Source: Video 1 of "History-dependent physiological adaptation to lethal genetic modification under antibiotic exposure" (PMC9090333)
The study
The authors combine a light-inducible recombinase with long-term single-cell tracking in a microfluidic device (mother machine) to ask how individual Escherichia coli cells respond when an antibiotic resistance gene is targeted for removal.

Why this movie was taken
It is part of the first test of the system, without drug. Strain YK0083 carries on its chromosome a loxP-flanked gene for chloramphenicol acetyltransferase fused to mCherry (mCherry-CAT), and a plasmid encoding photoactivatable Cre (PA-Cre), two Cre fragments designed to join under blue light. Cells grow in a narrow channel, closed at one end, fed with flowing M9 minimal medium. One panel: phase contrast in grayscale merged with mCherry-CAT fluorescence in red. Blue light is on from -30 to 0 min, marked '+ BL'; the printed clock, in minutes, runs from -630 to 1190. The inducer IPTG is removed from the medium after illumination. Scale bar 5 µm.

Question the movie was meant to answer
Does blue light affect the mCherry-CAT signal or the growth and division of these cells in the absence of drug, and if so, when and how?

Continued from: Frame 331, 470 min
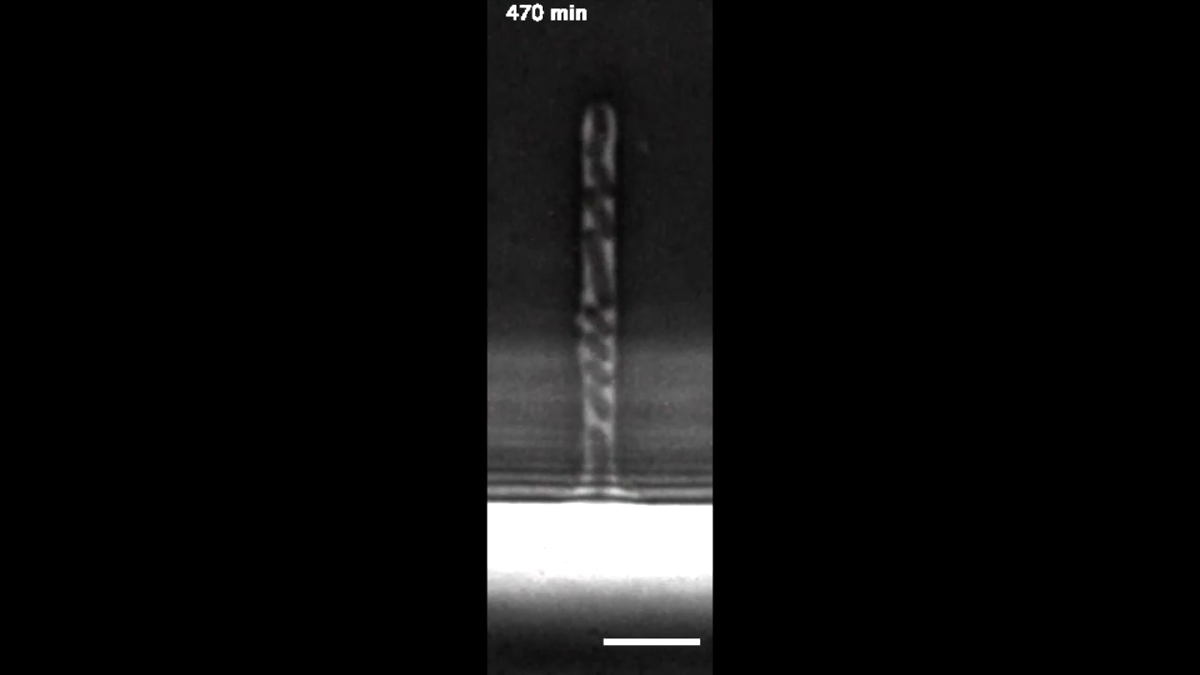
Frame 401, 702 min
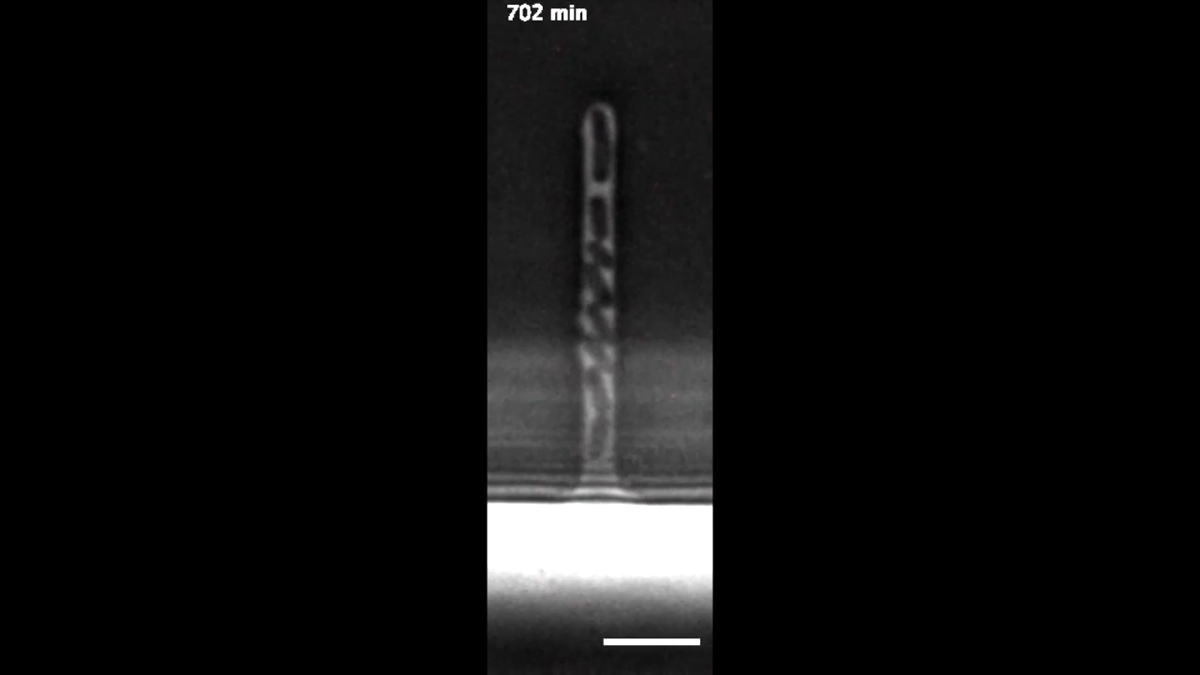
The cells keep growing and dividing for hours after losing visible mCherry-CAT, and none regains the signal. The founder, pinching at 470 min, is separate from its sister by about 490. It then lengthens from about 2.7 µm to more than 4.6 by 590, is two cells by 606, and has a clear gap between them at 614. The inner daughter reaches about 3.7 µm by 702. With the division near 350, the founder now divides about every two hours, against about five hours in the cycle before illumination, so losing CAT has not slowed it, as expected if CAT is dispensable without drug. Cells farther out are also pushed toward the mouth, with material lost by 546 and again by 702.

A brief repression or bleaching should have allowed recovery once the light was off. The lack of recovery nearly 12 h after illumination, through two further founder divisions, therefore favours permanent excision, although stable silencing would look the same. Each round of growth should also dilute any residual CAT. The spaces now separating inner cells look like looser packing, since both neighbours remain intact.

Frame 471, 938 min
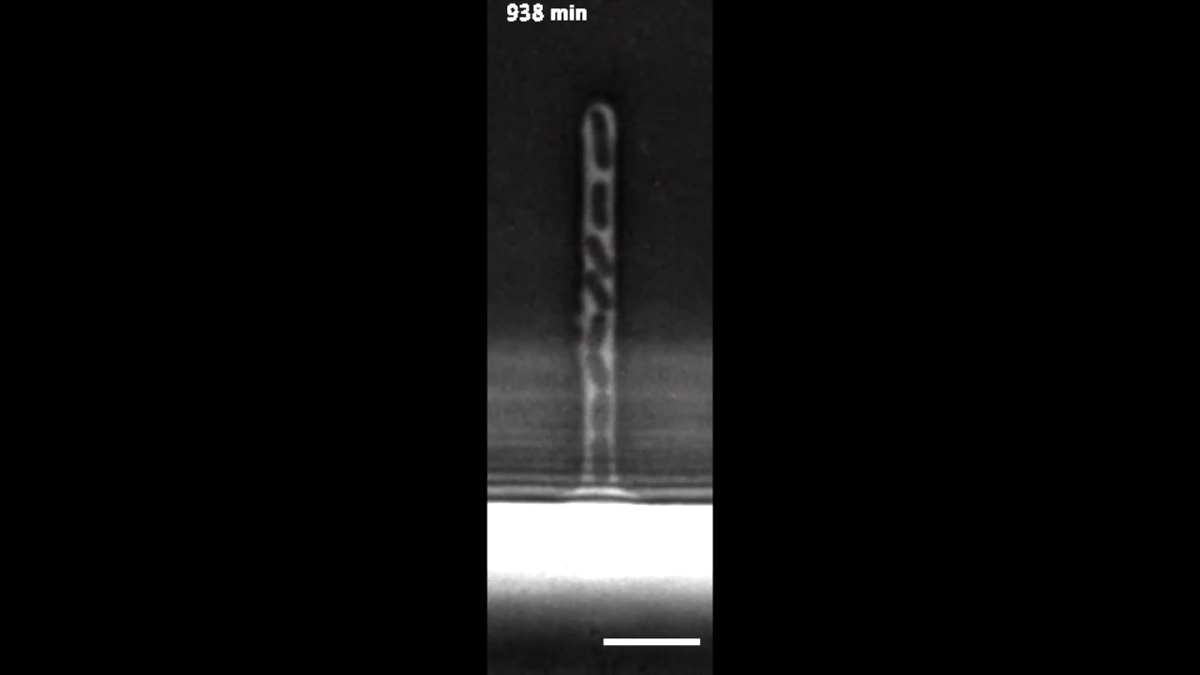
The founder lineage is now growing faster, and it still shows no mCherry-CAT above background. The founder, about 3.7 µm long at 702 min, lengthens to about 4.7 and has divided by about 750. The inner daughter divides again by 806, and its own inner daughter grows from about 2.6 to 4.4 µm, pinches at 902 and is clearly two cells by 914. Successive divisions are thus only about 1 to 1.7 h apart, down from about two hours earlier. Relief from making mCherry-CAT could contribute, but one lineage cannot separate that from changes in local nutrients, packing or the cell's own variability.

The other descendants also grow: the cell two places out from the founder at 822 has become two by 838. Between 750 and 758 the whole outer part of the file is swept away, leaving its outer end near the middle of the channel, and by 822 growth and sliding have brought cells back to the mouth.

Three further founder divisions without recovery strengthen the case for permanent, inherited excision, and would dilute any residual CAT roughly eightfold.

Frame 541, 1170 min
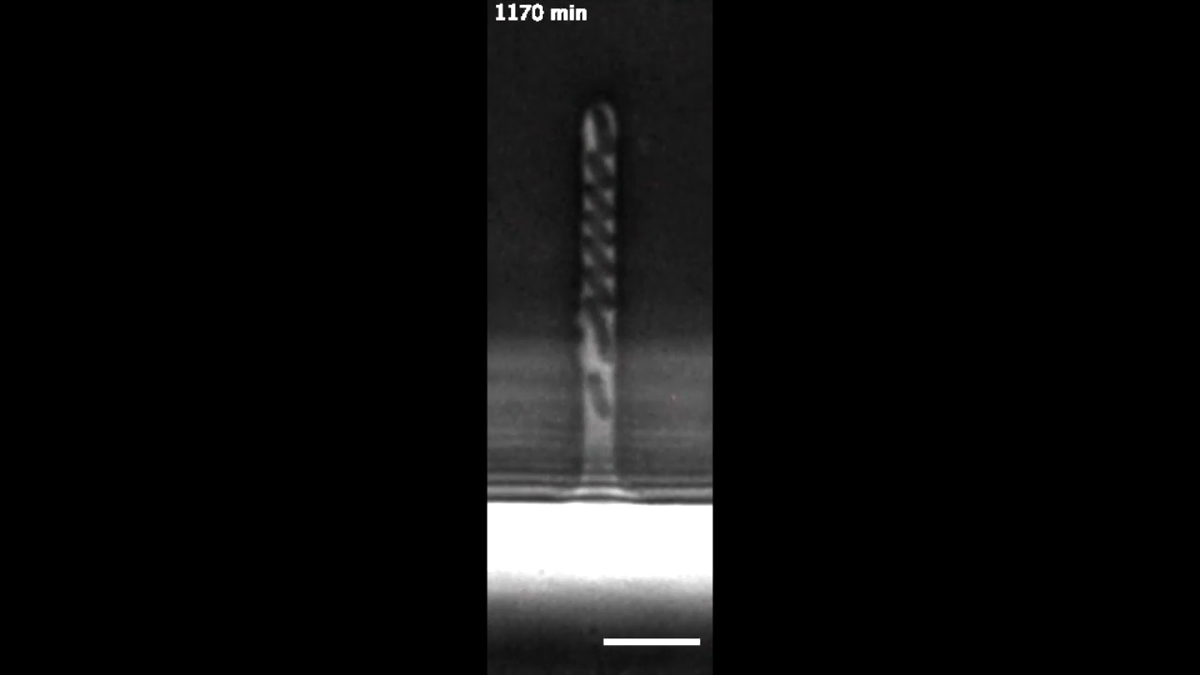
The cells are still growing and dividing without regaining visible mCherry-CAT, more than 19 h after blue light. Between 978 and 982 min nearly the whole file is swept out. The cell next to the founder was deeply pinched just before, so the two short cells left beyond a gap are almost certainly its daughters, shifted outward. The founder divides by 1002, giving four cells. These lengthen, the second and fourth from the closed end have each become short pairs by 1094, and about eight cells are present at 1130. This doubling in roughly two hours argues against lasting growth damage. The founder divides again by 1130, so its faster pace broadly persists.

The sister lineages separated from the founder only about an hour before the washout, so the whole file probably descends from that one cell. Its darkness shows stable inheritance rather than many independent excisions. Two more founder divisions should dilute any residual CAT a further fourfold. Together with the strong signal before light, this best fits permanent excision by Cre, with loss visible over hours and little cost without drug. Proof would need a DNA test. The slanted, zigzag arrangement probably reflects short, narrow rods tilting as growth pushes them outward, since no cell visibly lyses or filaments.

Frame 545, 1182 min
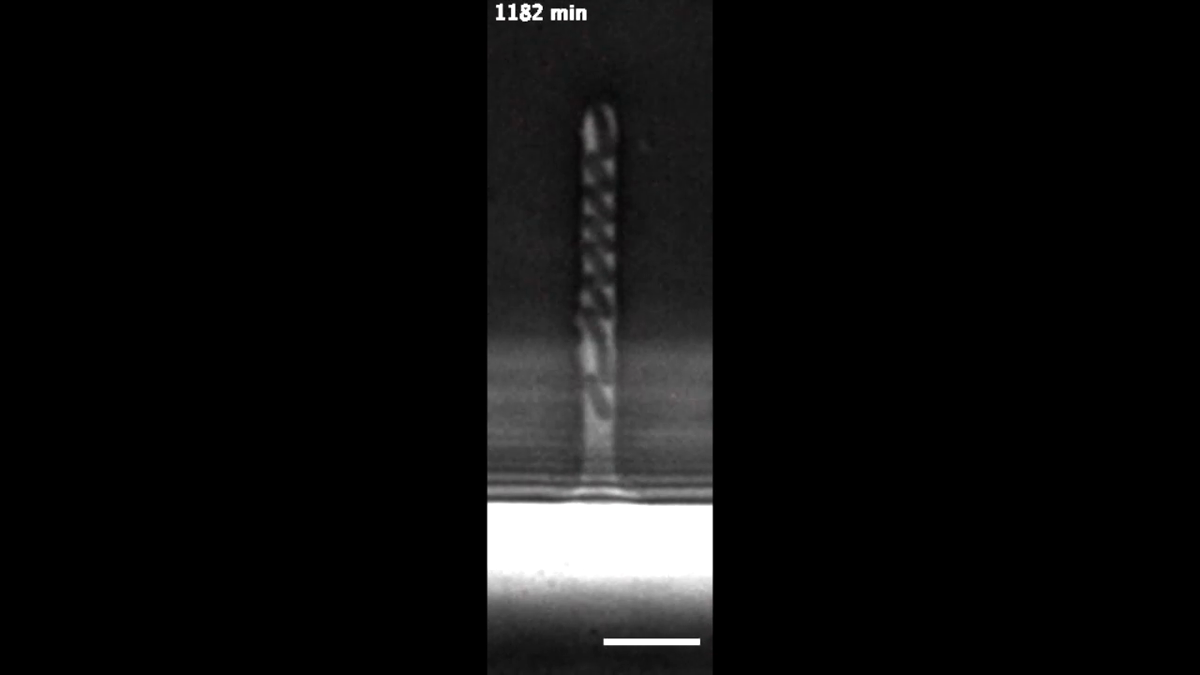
The cells are still growing without visible mCherry-CAT as the recording nears its end. Over these 12 min the inner file shifts outward by a few tenths of a micrometre, with no clear new division and no cell lost. The long outer cell swings closer to the channel axis, and its outer end advances about 1 µm to meet the outermost cell, which hardly moves. The gap between them has absorbed the push, so growth farther in is probably moving these cells before any are expelled. This sliding and turning supports the earlier idea that the zigzag comes from packing of narrow rods rather than damage.

So in this channel, blue light causes no visible arrest or lysis. mCherry-CAT fades over several hours of growth and stays absent for almost 20 h, best explained by inherited Cre excision. Without an unilluminated channel or DNA test, small growth effects and stable silencing cannot be excluded.

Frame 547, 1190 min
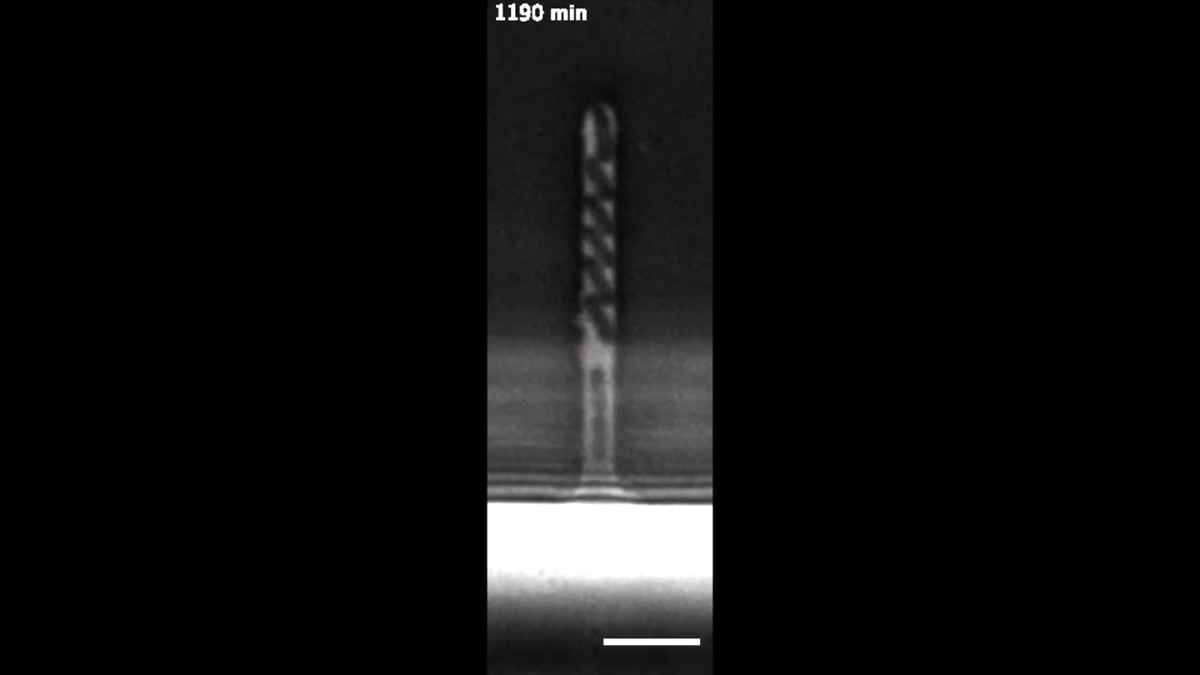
The outer cells slip abruptly toward the mouth in the last four minutes, showing that growth pressure built up inside is released in steps. Until 1186 min the packing hardly changes. By 1190 the outer end has moved outward by about 2 µm, and the long outer cell and its short neighbour probably now lie end to end along the channel axis, though the boundary between them is not clear. A gap of about 1 µm opens behind them.

The inner cells spread into the freed space, moving a few tenths of a micrometre near the founder and about 1 µm at the outer edge of the packed file. Growth with a doubling time of two hours would add only 2 to 3% in four minutes, so most of this is probably sliding and relaxation of crowded rods.

No cell visibly lyses or regains mCherry-CAT. The recording ends with an intact lineage, consistent with inherited excision and no obvious lasting growth cost without drug.

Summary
Blue light should join the two PA-Cre fragments into a recombinase that cuts out the loxP-flanked *mcherry-cat* gene. Existing mCherry-CAT would remain, then be diluted by growth. From -630 to -34 min the cells grew, divided and washed out at the mouth yet stayed labelled, so synthesis kept pace with dilution. During illumination (-30 to 0 min) stray light hid the reporter, but growth continued, and every cell was still labelled at 2 min. The founder's signal fell to about three quarters of that by 62 min, half by 130 and under a fifth by 242. One outer lineage stayed bright through a division, then washed out by 266 min. Only traces remained at 358 to 394 min, and no cell stood out at 470. The founder at the closed end divided near -385 and -88 min, then by 178, 350, 490, 606, 750, 806, 914, 1002 and 1130. After a washout at 982 min its descendants repopulated the channel and stayed dark to the end, best explained by inherited excision.

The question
Yes for the signal: after blue light, mCherry-CAT faded gradually over about 4 to 8 h and did not return (compare -630, 130, 938 and 1190 min). The delay and permanence fit gene excision followed by dilution. The outer lineage that stayed bright had the same light and loss of IPTG, which argues against either simply dimming every cell. In the paper's Video 2, the same strain under chloramphenicol also fell below a fifth of its signal by about 260 min. For growth, no arrest, lysis or filamentation was visible, and later divisions were closer together than before light. The movie answers the signal question clearly for this channel, but its cause and any subtle growth effect only partly. There is no unilluminated control or DNA test, stable silencing would look the same, and the late cells probably all descend from one cell, so they are not independent cases.

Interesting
1. From 2 to 98 min the founder lost about 40% of its displayed signal while lengthening only about a tenth. Bleaching or degradation may add to dilution, and display scaling may exaggerate the drop; I am fairly confident that dilution alone is insufficient. Illuminating a strain without loxP sites, and following mCherry-CAT after blocking synthesis, would separate these.

2. The founder grew little from its birth near -88 until about 98 min. This pause began before the light and resembles the one after its birth near -385, so light stress is not needed to explain it. Its divisions then came closer together, from about 5 h apart before light to about 2 h, and 1 to 1.7 h at the fastest. Relief from making the protein, or local nutrients and packing, could explain this; confidence is low from one lineage. Blue exposures can arrest *E. coli* under a microscope (PMC7193368), so many channels, with and without light and with and without Cre, would be worth comparing.

3. An outer cell doubled in length and divided between 174 and 222 min without dimming, while inner cells faded. It probably kept an intact gene copy because of low PA-Cre or chance; in batch culture some cells of this strain keep the gene after an hour of light (PMC10262074). The brightness difference is certain, the cause is not. Labelling PA-Cre and the locus, in a device that retains such cells, would show whether they later fade.

